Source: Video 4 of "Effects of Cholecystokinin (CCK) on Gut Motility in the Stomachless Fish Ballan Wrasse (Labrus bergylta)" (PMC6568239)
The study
The authors remove the whole intestine from juvenile ballan wrasse (15-20 g), keep it in aerated Ringer's solution at 14°C, film it, and measure its diameter along its length over time to describe motility and test the hormone CCK and blockers of its receptors.

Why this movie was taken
It is one of four examples (Videos 2-5) of motility in empty intestines, contents flushed out. No drug is mentioned for it. The gut is unstained, lit from behind. It hangs in a glass tube, oral end tied shut with thread, anal end tied to a small weight, with slack so its length can change; the wide bulbous part, here apparently at left, is the anterior end. The grey strip above is a spatio-temporal map made from the video: position along the gut runs horizontally, time vertically, dark is narrow and light is wide. The printed "50" is probably a time mark on the map; its unit is not shown. Filmed at 3.5 frames per second; playback is 30 times faster than real. No scale bar.

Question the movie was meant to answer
What changes in diameter, shape or length, if any, occur along the empty intestine, and where?

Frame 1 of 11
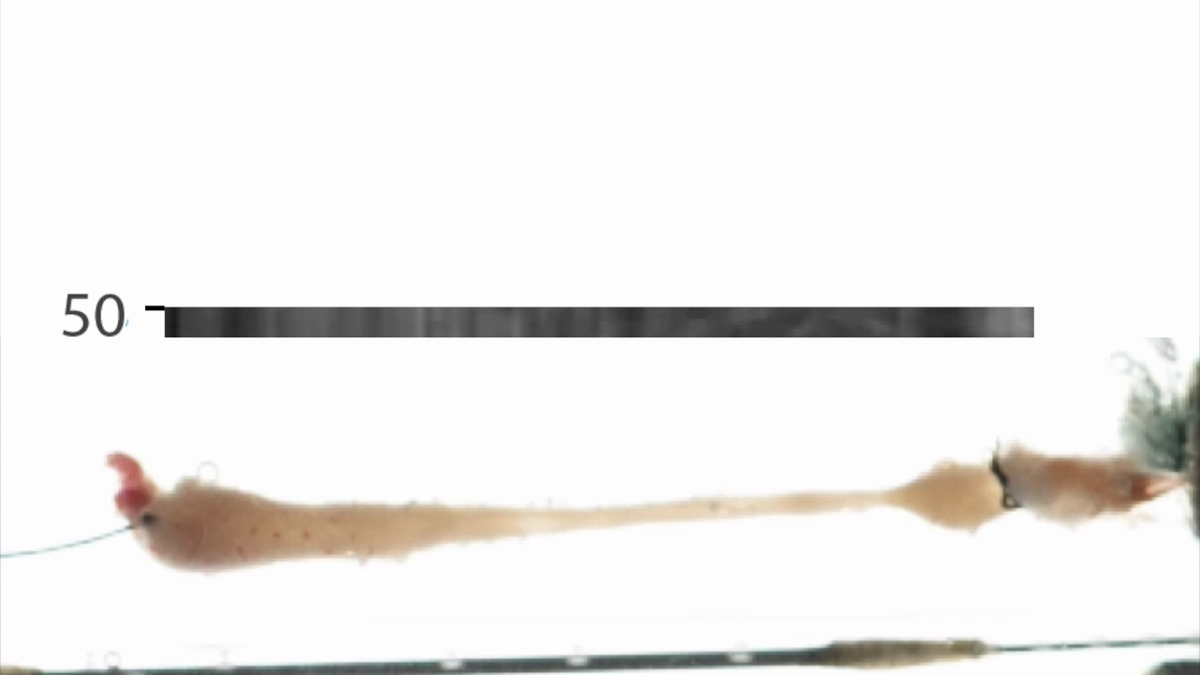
This is the isolated intestine of a stomachless fish, in which the wide anterior bulb receives food directly. The bulb has been proposed to hold and mix meals like a stomach, but in this species its gene expression looks like that of ordinary digestive and absorptive intestine (PMC5840709). In fish intestine generally, an inner circular muscle layer narrows the tube and an outer longitudinal layer shortens it. Enteric neurons, and probably pacemaker-like interstitial cells, coordinate the two, so the organ can still move after losing its connections to the brain. CCK, released by gut endocrine cells in response to nutrients, can tune this activity. No drug is mentioned here, so the movie probes spontaneous motility without a meal's bulk to stretch the wall.

The gut is now strongly graded in calibre: the bulb is broad, the midgut tapers, and a long posterior stretch is slender up to an abrupt widening just before the anal tie. That widening is probably the hindgut, which in this species takes up about the last 15% of the intestine (PMC7877642); the neck leading into it may be a sphincter-like region. The slender stretch could reflect circular muscle tone, simple emptiness, or its resting anatomy. A denser band just ahead of the neck is also about 40% wider than the wall on its oral side, so it is probably gathered mucosal folds or a little retained fluid or mucus rather than a ring of contraction. One frame cannot separate active contraction from resting shape; movement of these borders would.

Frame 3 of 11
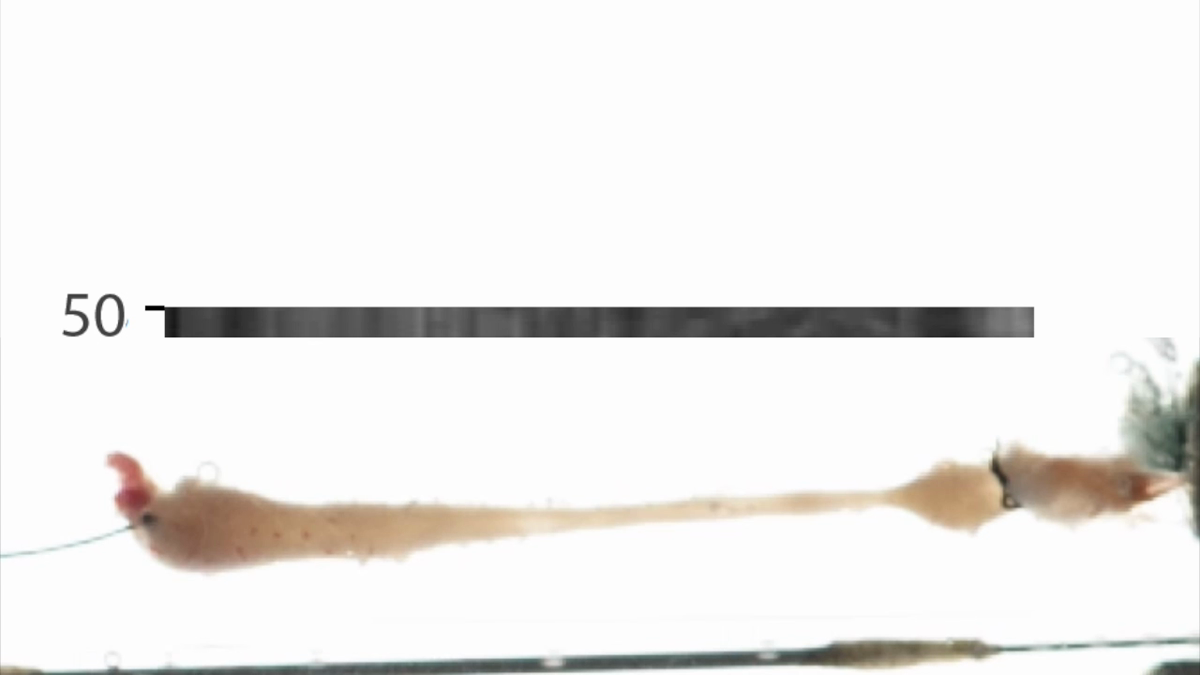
The intestine is nearly still over this interval, but the wall begins to yield in one place. Where the bulb's taper passes into the midgut, about 40% of the way along, the tube widens by about 3%, its two edges moving apart. That is probably circular muscle relaxing there, or a little fluid arriving from next door. The change is only just larger than the flicker of the edges.

Elsewhere the bulb, the slender posterior stretch, the denser band and the neck keep their calibre within that flicker. The dark spots on the bulb wall and the two ties keep their spacing, so longitudinal muscle shows no net shortening.

The slender stretch and neck could be held by sustained tone or could be resting anatomy. Gut muscle generally alternates between active bouts and rest, and an empty lumen gives stretch-sensitive enteric neurons little to trigger reflexes, so activity this faint is not surprising. Whether the widening is the start of a movement cannot be told from one small step.

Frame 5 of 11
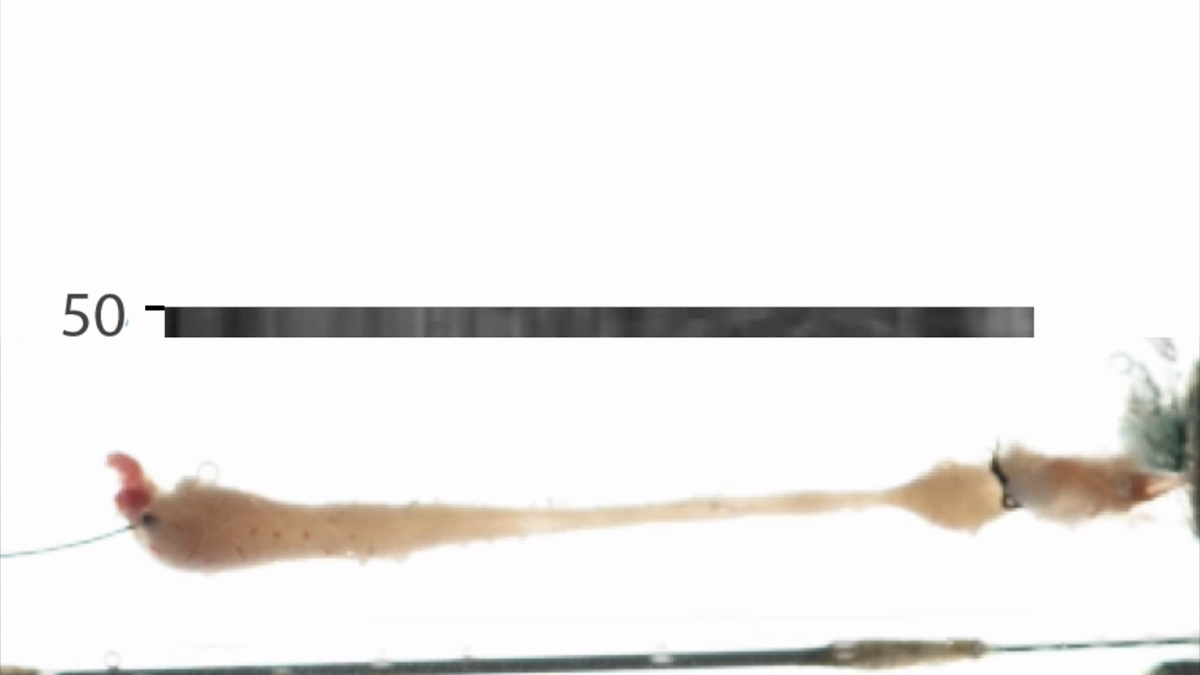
The circular muscle is now weakly active in the posterior gut. A short zone of the slender stretch, about 70% of the way along and just behind a dark mark on its wall, narrows by about 7% as both edges draw in, which fits a shallow local contraction of the circular layer. The wall between the denser band and the neck also draws in slightly, while the taper near the bulb goes on widening by another 2–3% and the probable hindgut widens by about 1%. The bulb holds its width and the ties keep their distance, so the gut changes calibre locally without shortening.

The spatio-temporal map has the same pattern. Over the bulb and most of the anterior gut its bands run nearly straight along the time axis, meaning diameter there was steady. Over the posterior half, bands step, slant or curve, which suggests shallow diameter changes shifting along the wall. They lean in both directions along the gut, so no single direction of travel can be read from them.

Low stretch in an empty lumen may keep these contractions shallow, but no nerve or muscle signal is recorded, so whether neurons or the muscle itself drives them is open.

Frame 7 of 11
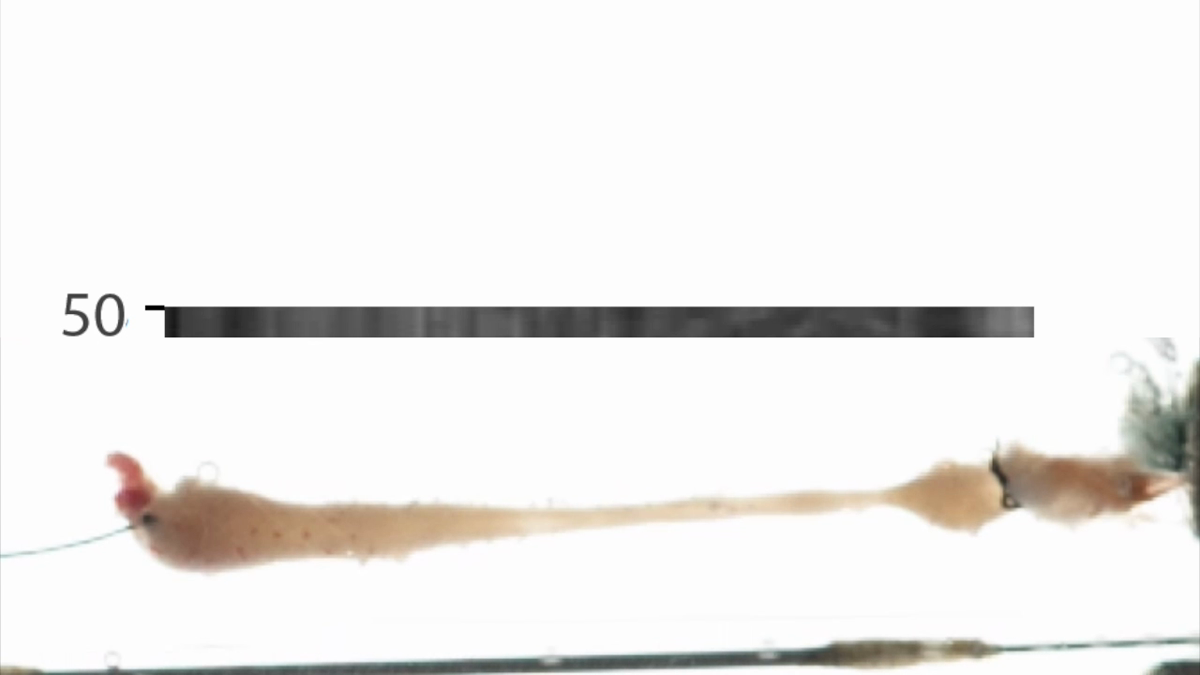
The posterior gut continues a shallow, patchy movement of its circular muscle. The narrowed zone behind the dark wall mark tightens by another 4–5%, and the neck before the probable hindgut also closes slightly. Between them, the wide, dense band swells at its anal edge, where the tube widens by a few per cent, and its widest point edges toward the neck. A constriction with a wider part on its anal side is the pattern that would squeeze a little retained fluid or mucus toward the anus, though the lumen itself is not visible.

The dark wall mark stays in place to within a fraction of the gut's width and the ties do not move, so drift or shortening of the whole organ does not explain these changes. In vertebrate gut, local distension can trigger contraction on its oral side and relaxation on its anal side (shown in rabbit colon, PMC3997013); a similar reflex could be at work here, but purely muscular activity would look the same. The probable hindgut is also slightly fuller than before, from relaxation, a little fluid or a small roll. The bulb remains quiet.

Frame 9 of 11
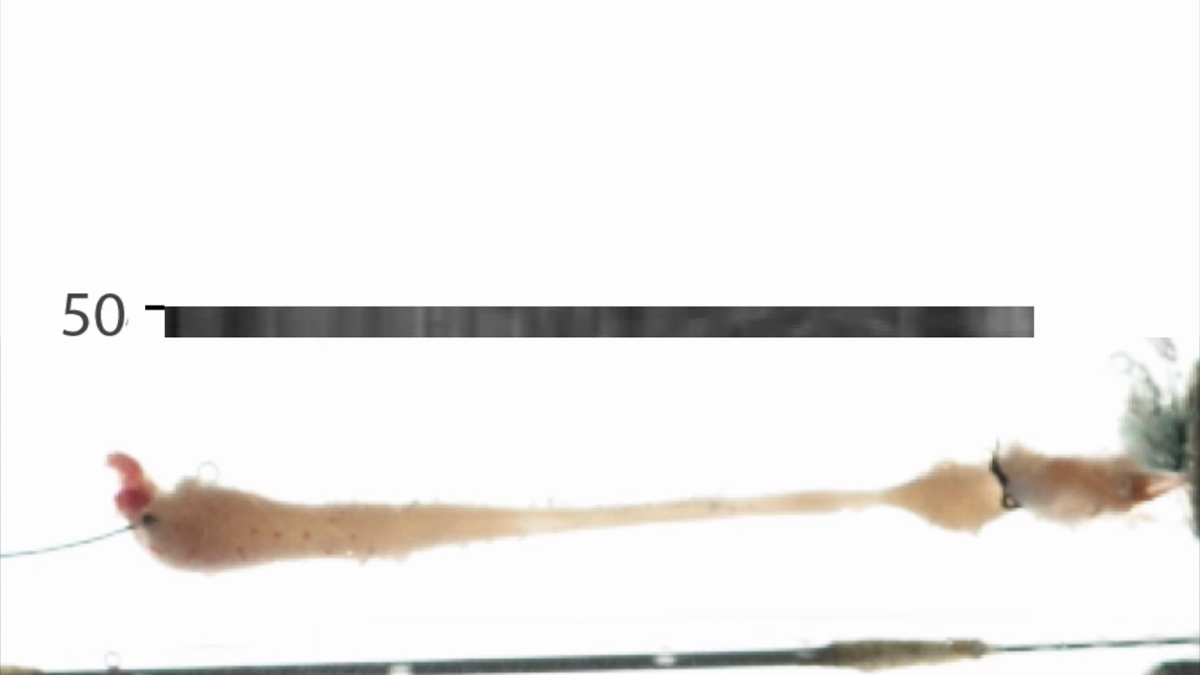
The dense, wide band is now travelling toward the anus. Its widest point and its leading edge move closer to the neck, while the wall it leaves behind narrows by about 6% and the wall it enters widens by about 4–7%. Narrowing behind and widening ahead is the form of a shallow propagating contraction, probably circular muscle closing on the oral side and pushing retained fluid, mucus or folded mucosa forward.

The dark mark on the wall farther forward stays put, so the shape passes along the wall rather than the gut sliding past. The total outlined area of the slender posterior stretch also stays the same to within 1%, as expected if contents are shifted along it rather than lost.

Farther forward, narrowing starts to spread orally past the dark mark, and beyond it the slender stretch widens by about 5%. Disturbance is therefore moving both ways from the earlier constriction, which would mix contents more than transport them. In this species ripples, meaning shallow contractions that travel a short way in either direction, are a recognised pattern (PMC7877642). The bulb and the distance between the ties are unchanged.

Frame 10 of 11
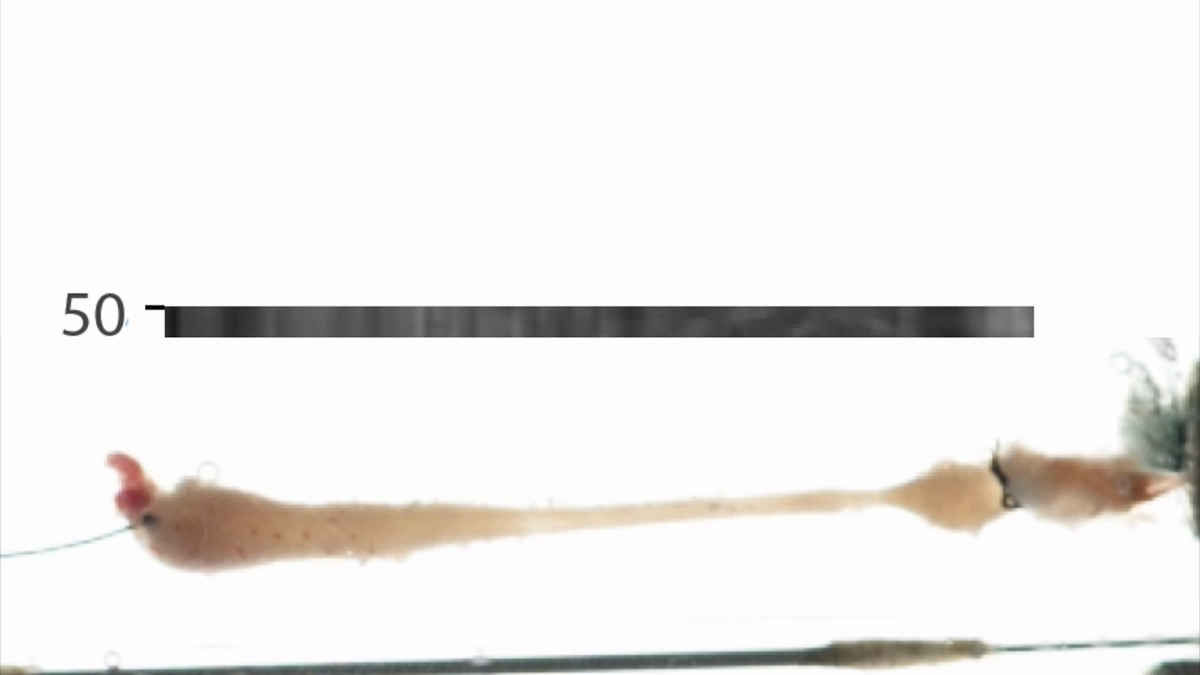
The travelling wave goes on in the posterior gut, and its largest single step falls here. The wide band moves again toward the neck, with the wall behind it narrowing by a further 5–8%. At the same time the narrowing around the dark wall mark deepens by 6–7% and has reached farther orally, with the gut just forward of it a little wider. The circular muscle is therefore contracting in at least two places, one following the band toward the anus and the other extending toward the bulb.

The band has become slightly paler as it spread, which fits fluid or loose folds being redistributed better than a fixed thickening of the wall. The neck keeps its calibre and the probable hindgut no longer widens visibly, so nothing clearly passes between them in this step.

The ties keep their distance and the bulb holds its width to within 1%. Because the preparation was mounted with slack, the ties should not have prevented shortening, so longitudinal muscle activity is probably low while circular muscle works locally. The places and signs of these diameter changes agree with the stepped and slanting bands in the map, so those bands probably record this same episode.

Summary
The fish intestine moves by circular muscle, which narrows the tube, and longitudinal muscle, which shortens it. Enteric neurons and probably pacemaker-like cells coordinate the layers, so an isolated gut can contract on its own.

This empty gut made shallow, local circular movements without shortening. By frame 3 the taper near the bulb began to widen, reaching about 8% by frame 10. By frame 5 a short zone of the slender posterior stretch, about 70% of the way along, had narrowed by about 7%, and by frame 9 by some 13%. From frame 7 a wide, dense band ahead of the neck shifted toward the anus, moving about 2% of gut length by frame 10 as the wall behind it narrowed. The narrowing also spread orally at frames 9 and 10. The probable hindgut widened by 2–3%, mostly by frame 9. The bulb and the distance between the ties stayed constant.

No clock is shown. At 30-fold playback and ordinary video rates, 11 frames cover only about 5–13 seconds of real time.

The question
Diameter changed, but only slightly and mainly in the posterior half: narrowing around and just behind the dark wall mark, and anal movement of the wide band. The taper and the hindgut widened a little. The bulb kept its calibre to within 1%, and the length did not measurably change. Frames 1, 7, 9 and 10 show this best, and the changes are hard to see without comparing outlines directly. The map agrees: its posterior bands step and slant in both directions, at the places where the gut's width changed.

Over the same number of frames the guts in Videos 2 and 5 changed more and the gut in Video 3 changed less, so activity in empty guts varies widely. Such a short clip cannot give a frequency or show whether the wave crossed the neck.

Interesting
First, the band moved toward the anus while the dark wall mark stayed still, so a shape travelled along the wall. If this gut is 5–9 cm long, as in similar preparations (PMC7877642), and the clip lasts about 5 seconds, the speed is roughly 0.2–0.4 mm per second, within the range reported there for ripples (0.04–0.67). I am confident of the movement, not of the speed or the name. A scale bar and a longer recording would settle both.

Second, narrowing spread orally as the band moved anally, and the area of the posterior stretch stayed constant. This suggests that retained fluid or mucus was shuffled, as in mixing. Confidence is moderate. Dye or small beads in the lumen would show the flow, and tetrodotoxin would test whether nerves are needed.

Third, the hindgut widened a little behind a neck that stayed narrow. Fluid entry, relaxation or a slight roll could each explain this, since mostly one edge moved. Confidence is low. A second camera angle would exclude a roll, and local pressure recording with a nitric oxide donor could test whether the neck works as a sphincter.

